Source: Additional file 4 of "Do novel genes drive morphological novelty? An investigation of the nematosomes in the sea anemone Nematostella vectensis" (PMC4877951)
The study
The authors re-examine the cells, function and gene expression of nematosomes, small free-floating multicellular bodies that circulate in the body cavity of adult Nematostella vectensis and are also found in the jelly of its egg masses. They were already known to contain cnidocytes (stinging cells), but their function was debated.

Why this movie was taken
It is a behavioural assay on living material. Live nematosomes were isolated from freshly spawned egg masses, washed and concentrated in a little 1/3X filtered seawater in a small glass dish; recently hatched brine shrimp (Artemia salina) were then introduced. Single view of the dish through a dissecting microscope with a digital camera; no fluorescent marker. The small pale specks are presumably nematosomes, though nothing is labelled; the larger orange-brown animals are the shrimp. Bright streaks at the edges are probably reflections from the glass. No clock or scale bar is visible; playback speed is not stated. Companion movies show shrimp with polyp tentacles and with seawater alone.

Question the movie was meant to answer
How do brine shrimp behave after being placed with live nematosomes, and does their behaviour change over time?

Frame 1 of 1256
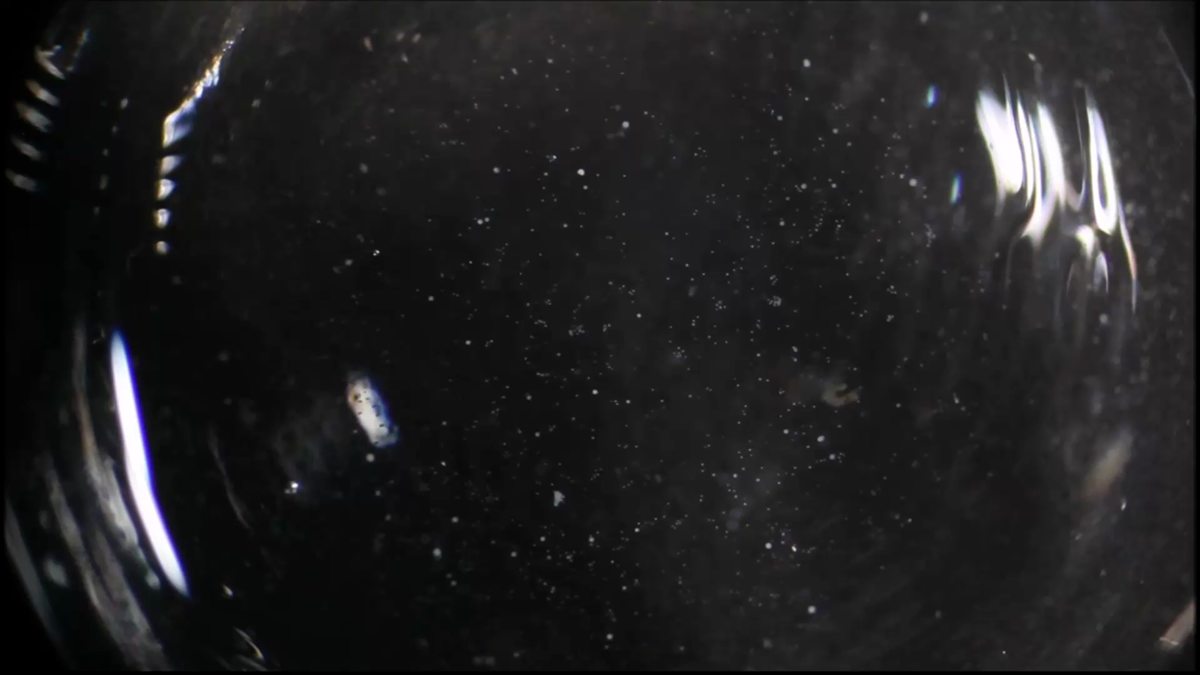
The dish holds a suspension of free-living sea anemone tissue, apparently not yet mixed with its target. Nematosomes are small balls of cells that circulate in the adult's body cavity and are packed into the egg jelly at spawning. In other work they have been shown to carry cnidocytes, along with flagellated cells that let the bodies move without a nervous system or muscle of their own. Each cnidocyte holds a pressurised capsule that, when triggered, everts a thread that can pierce, stick to or poison what it touches. Discharge takes far less than a second and each capsule fires only once.

The assay asks whether these bodies, detached from any tentacle, can affect active prey. Newly hatched Artemia swim by beating their antennae, so entanglement or venom should show up as slowed, jerky or halted swimming.

Here the presumed nematosomes lie dispersed as hundreds of pale specks, mostly single, with a few loose clusters. The larger, brighter specks may be aggregates, eggs or jelly debris. No shrimp is clearly recognisable; one blurred brownish body among the specks could be an out-of-focus animal. A single frame cannot show whether the nematosomes are swimming, nor whether any cnidocyte has fired.

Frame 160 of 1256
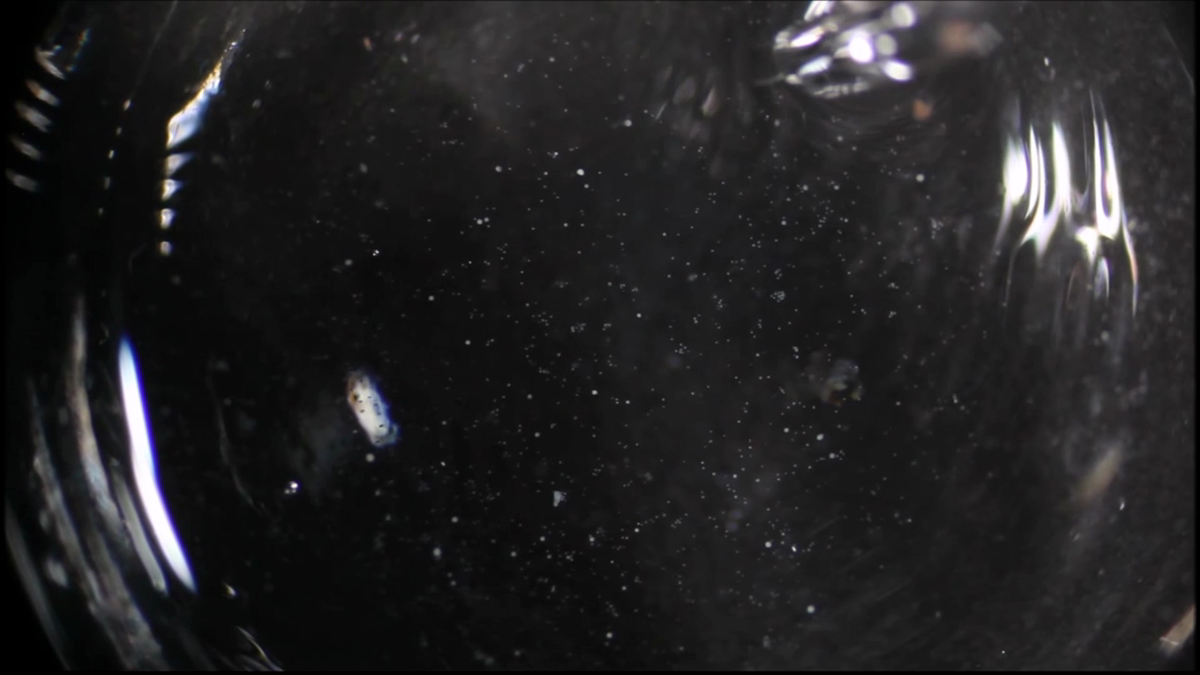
The nematosomes are about to meet their target: shrimp are probably being delivered now. Until this point the presumed nematosomes had stayed almost exactly in place, so most have probably settled on the dish floor. Any flagellar beating is not carrying them across the dish on this timescale, though slow turning on the spot would be too small to see here.

Late in the interval a glistening, rippled object enters at the dish edge, most likely a pipette tip or a drop breaking the water surface, with blurred orange-brown bodies beside it that fit Artemia. Nearby specks have shifted or vanished while those farther away hold position, as expected if inflow rather than swimming moved them.

The brownish body I flagged earlier never travelled, so it is unlikely to be an actively swimming shrimp. No contact between shrimp and nematosomes can be made out yet, so cnidocyte discharge remains untested.

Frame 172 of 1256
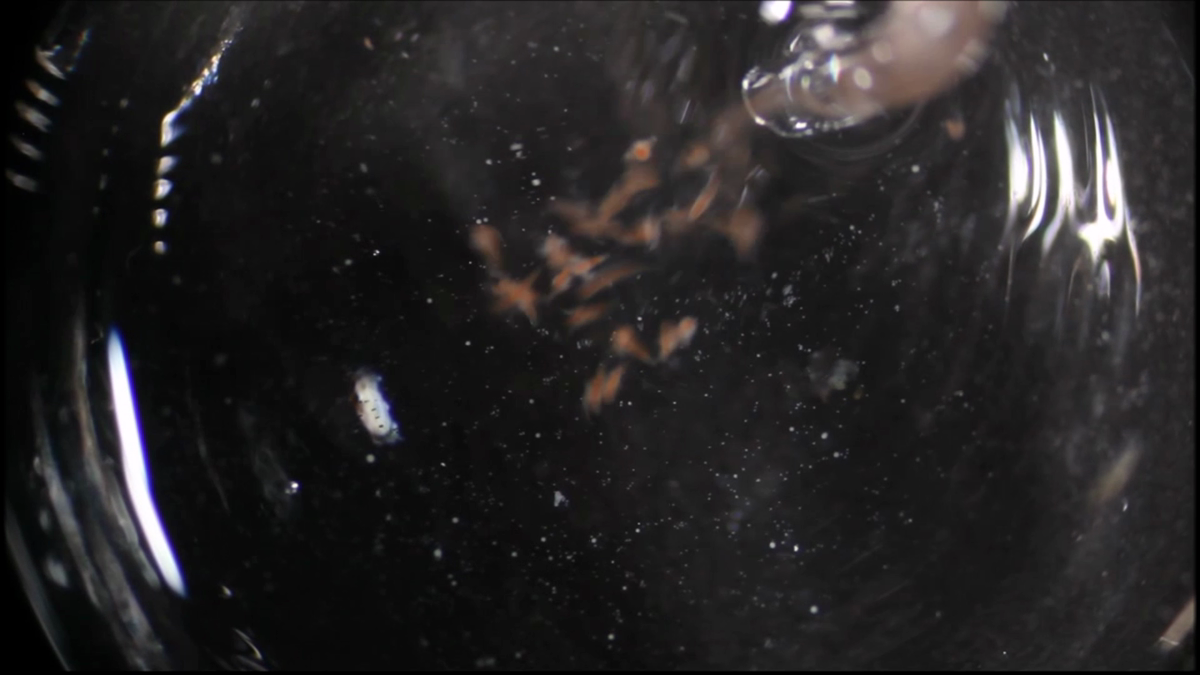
The shrimp are now among the nematosomes: the object at the dish edge is a pipette tip, confirming the earlier guess, and it expels a dozen or more Artemia into the suspension. One animal emerges first, then a dense plume follows. The shrimp are smeared along the jet at first, then resolve into separate bodies as the flow slows, some with branching outlines that are probably spread antennae. Their travel so far is mostly passive, so it says little about swimming ability or sting effects.

The jet also carries the presumed nematosomes. In the patch under the plume hardly any speck can be found where it lay before, and about a quarter fewer are visible there; lower in the dish many still match. This mixing probably brings some shrimp and nematosomes together, but no attachment can be resolved. In Nematostella, stinging is triggered by prey chemicals and touch together (PMC10418081), and both cues may now be present. Whether any capsule fires is not visible; the test begins once the shrimp swim under their own power.

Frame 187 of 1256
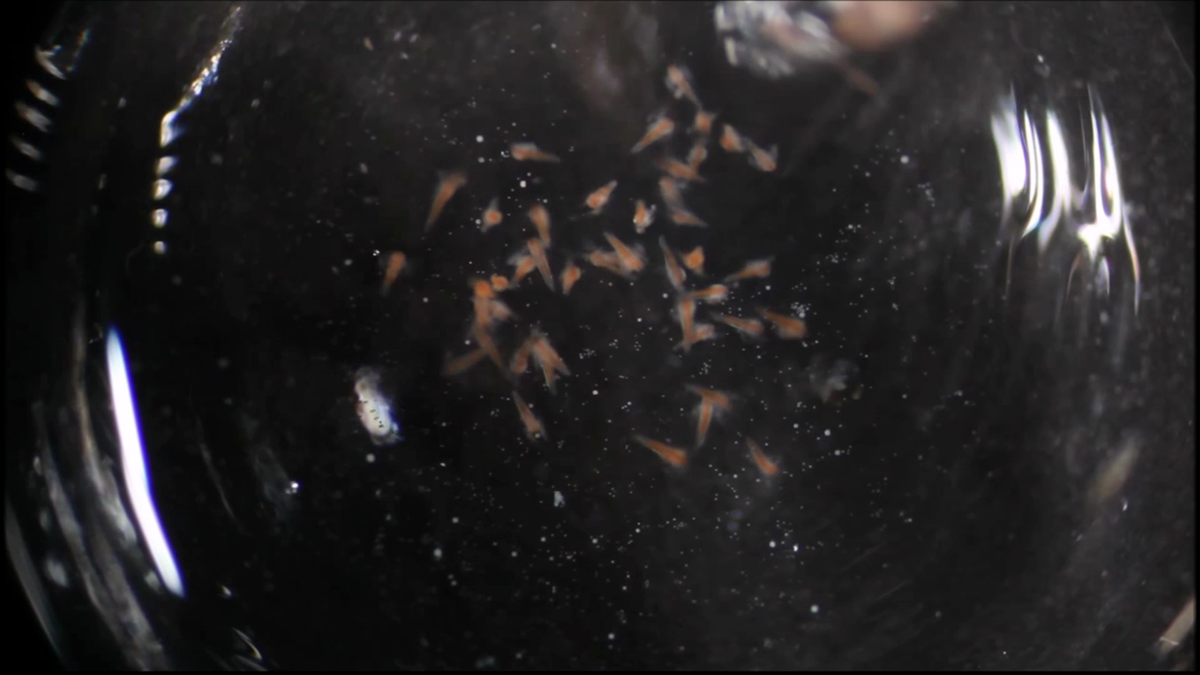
The shrimp are switching from being carried by the jet to swimming under their own power. Roughly three dozen are now in the dish, more than the dozen I could separate earlier, and the smeared plume has become distinct tapered bodies. Neighbours turn and move in different directions, which a fading current alone would not easily produce. The pale, blurred fringe at the broad head end fits beating antennae, the main swimming limbs at this age. The narrow end is the developing trunk.

The delivery has rearranged the nematosomes. The patch swept by the jet now holds about half the specks it held before, those just beyond it are slightly denser, and the lower dish is unchanged, so the flow probably pushed them toward its rim. Many specks, including a loose cluster beside the shrimp, now barely shift. They are not visibly chasing prey; encounters probably depend on shrimp swimming into them or stirring them up.

Shrimp overlap specks in this view but may be swimming above them. No animal is clearly snagged or paralysed. This early activity is the baseline for judging any later slowing.

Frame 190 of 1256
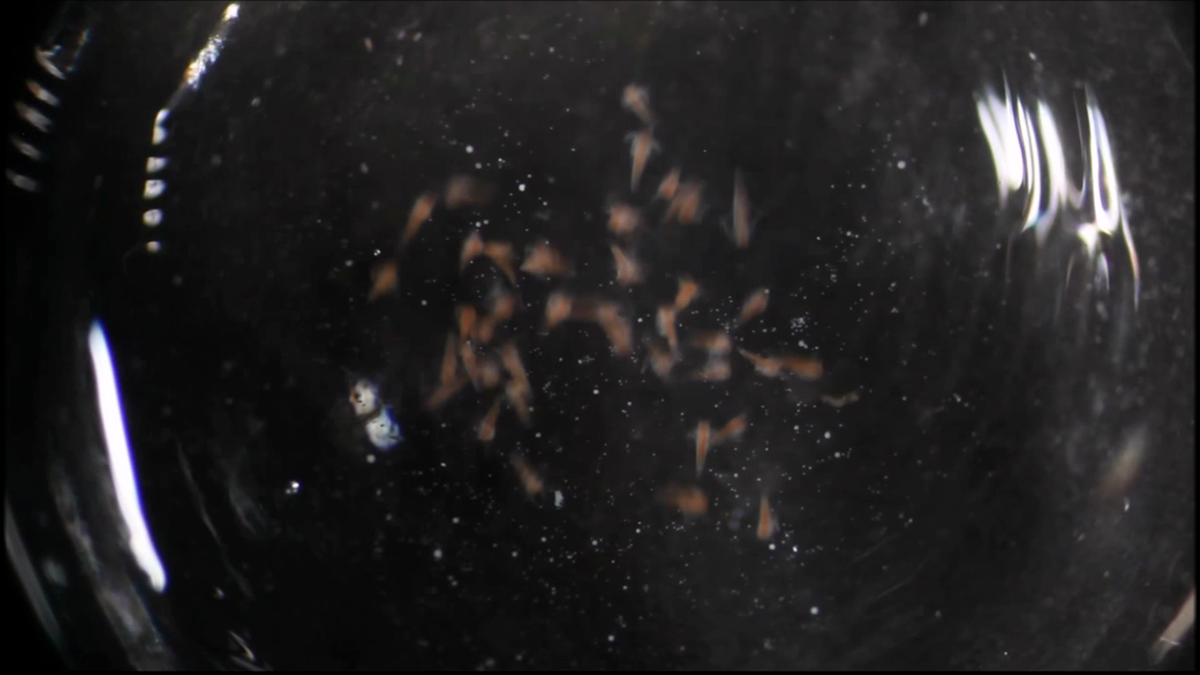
The shrimp remain active, and in only three frames the crowd has rearranged enough that many individuals cannot be matched with confidence. They still point in mixed directions, which supports self-propelled swimming. The pipette has now left the view, however, and its withdrawal disturbed the water, so residual flow probably adds to their travel. Many bodies look softer, from rapid movement or a change in focus, so their antennal strokes cannot be judged.

Many of the presumed nematosomes farther from the crowd hold position, while a few near its edge shift slightly, as expected if local currents move those not firmly settled. The loose cluster beside the shrimp persists without visibly closing on them. The pale body that seems to split in two is most likely a surface reflection, not dividing tissue.

No shrimp is clearly snagged or halted. That does not rule out cnidocyte discharge: threads are too fine to see here, and too little time has passed to show any slowing from venom.

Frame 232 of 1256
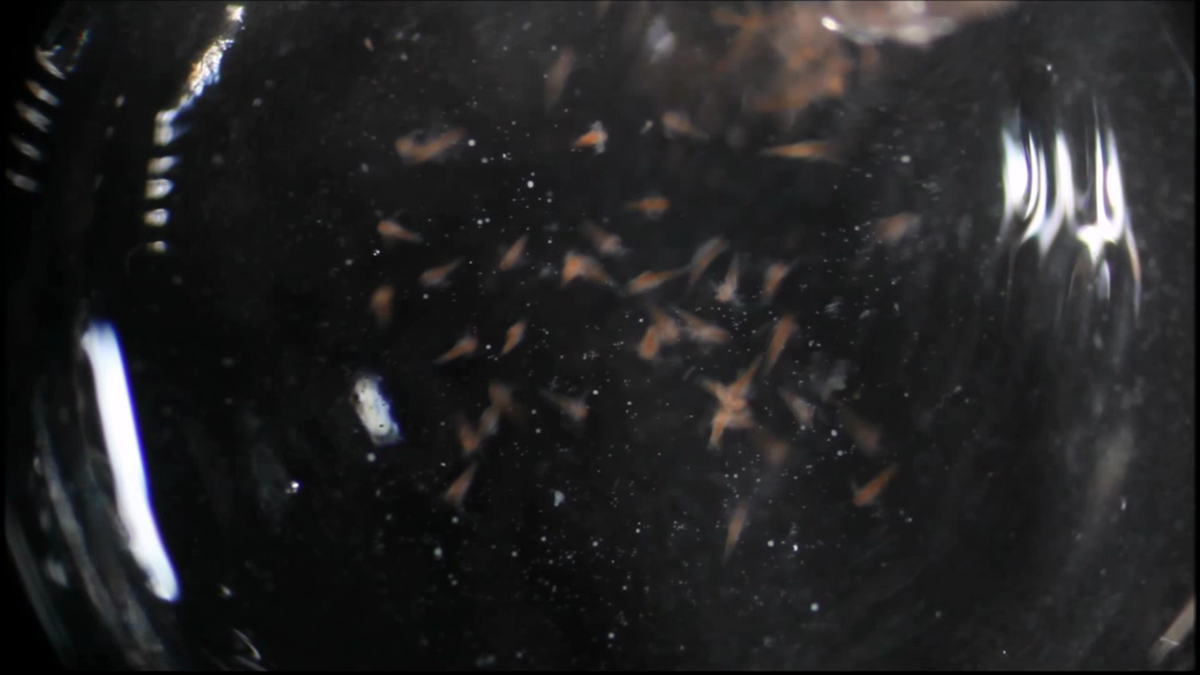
The shrimp are swimming freely and using their own propulsion to spread out from where they were released. The dense crowd loosens into scattered individuals, some well outside the original patch. They leave in different directions while specks around them barely move, so the pipette's leftover current cannot explain most of this travel. Several now show splayed pale appendages at the head end, most likely the swimming antennae.

So contact with the presumed nematosomes has not caused any obvious rapid, general paralysis. A few weak stings could still go unnoticed, and many shrimp may be swimming above the settled bodies. Shrimp meet, overlap and form new groupings; the star-shaped group now present is probably crossing bodies rather than entanglement, though it would need to persist to tell.

The pipette then returns with a blurred orange-brown mass, probably a second load of shrimp. Delivery is therefore not finished, and its disturbance will again confuse swimming with flow.

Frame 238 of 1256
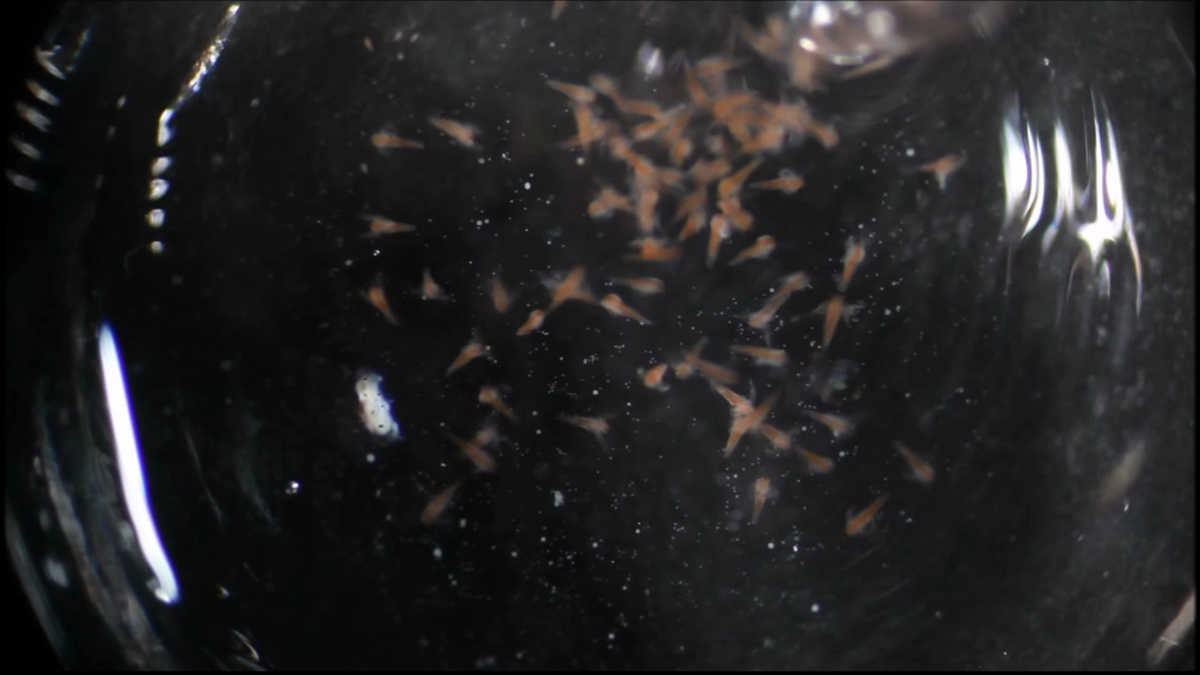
The assay now holds two groups of shrimp with different exposure times, because the pipette does deliver a second load, confirming the earlier guess. A few dozen Artemia leave the tip as a smeared plume, pointing roughly along the jet. Within a few frames they resolve into separate bodies facing many directions, so they are probably starting to swim as the flow weakens, although turbulence could also turn them.

The first shrimp still change position and heading, several with antennae spread, so their longer exposure has not visibly stopped them. Once the groups mix, though, any later slowing will be hard to tie to a known exposure time.

The star-shaped group stays in nearly the same place, but its arms rearrange, and six frames are too few to separate crossing bodies from entanglement. Most presumed nematosomes barely shift, while a few near the plume are nudged. More prey should raise the chance of contact, but no attachment or discharge can be resolved.

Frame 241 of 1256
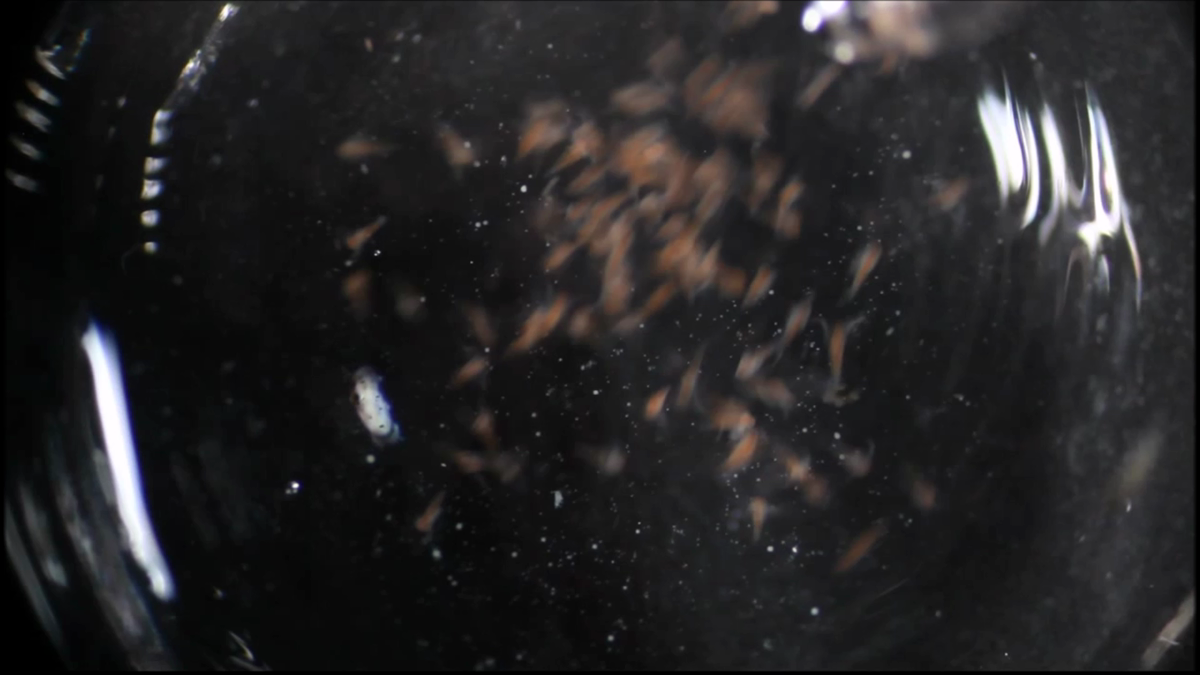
Flow from the second delivery is again moving the shrimp. The new animals spread from the pipette into the middle of the dish, where they mix with the first group. Many bodies blur along the same slanted direction, including first-group shrimp outside the plume, as expected if the water is carrying them along together. The mixed headings I took as early swimming were therefore at least partly turbulence.

The presumed nematosomes barely shift under the same disturbance, which supports most of them lying settled on the floor while the shrimp are suspended above. Overlap in this view therefore overstates real contact, and cnidocytes probably get fewer chances to fire than the crowding suggests.

The star-shaped group has lost its crossed outline and its members now lie apart, which favours briefly crossing bodies over lasting entanglement. One shrimp nearby holds its antennae widely spread, but a single posture cannot distinguish a swimming stroke from a stalled limb. No snagging or paralysis can be made out.

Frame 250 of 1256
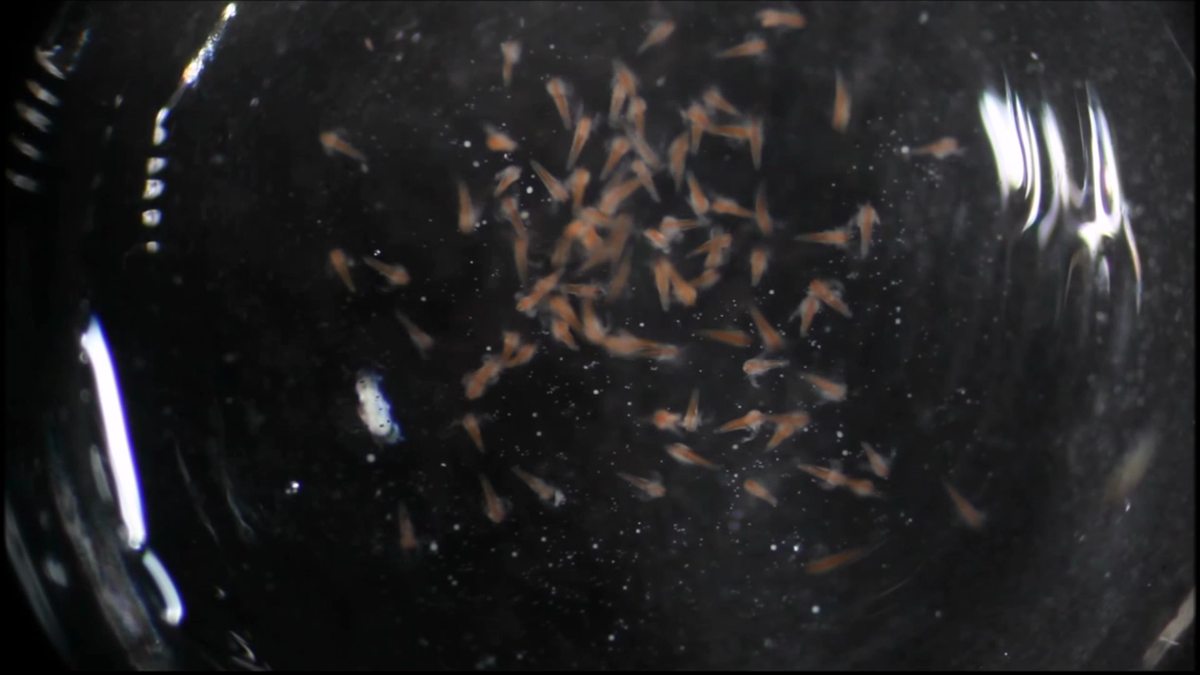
The shrimp are swimming for themselves again as the second delivery's flow dies away. Once the pipette leaves, the shared slanted blur disappears within a couple of frames, and dozens of separate bodies point in unrelated directions and keep changing places. That quick loss of alignment supports the earlier reading that the jet was carrying both groups. Many broad head ends now show pale, spread or curled appendages, most likely the antennae caught at different points in their stroke.

Some shrimp below the main crowd, including a close pair, stay in nearly the same spot while others shift. They could be pausing, stroking weakly or held by a thread; the interval is too short to tell, and the first and second groups can no longer be separated. The presumed nematosomes hold position beneath the moving crowd, again suggesting they are not pursuing prey. No attachment can be resolved and there is no general paralysis, so this is best used as the fresh baseline for the mixed population.

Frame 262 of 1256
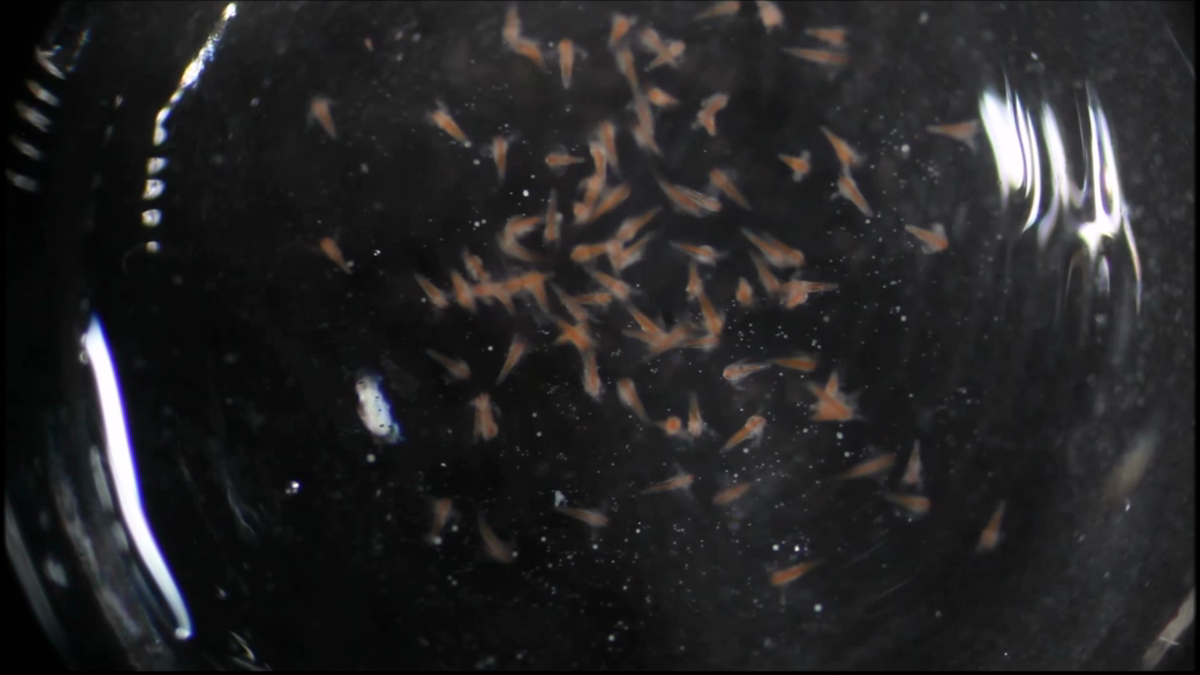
The mixed population is still swimming strongly, with shrimp spreading from the densest knot near the middle of the dish. The knot loosens into smaller, changing groups with no shared heading, as expected from self-propulsion rather than leftover jet flow. Antennae remain spread or curled in varied poses, though separate stroke phases cannot be followed.

The close pair noted before still has not left its spot, and a third shrimp just beside it also stays put with nearly the same heading. They are not rigidly fixed: one of the pair turns until it is seen almost end-on. Another shrimp comes alongside and moves away, so this spot does not trap every visitor. The stationary animals could be tethered by cnidocyte threads, weakened by venom, or simply hovering or resting on the floor; no thread or attached nematosome can be resolved. The larger presumed nematosomes hardly move, but many small ones under the crowd shift, as expected if passing shrimp stir them. Any effect remains confined to a few individuals at most.

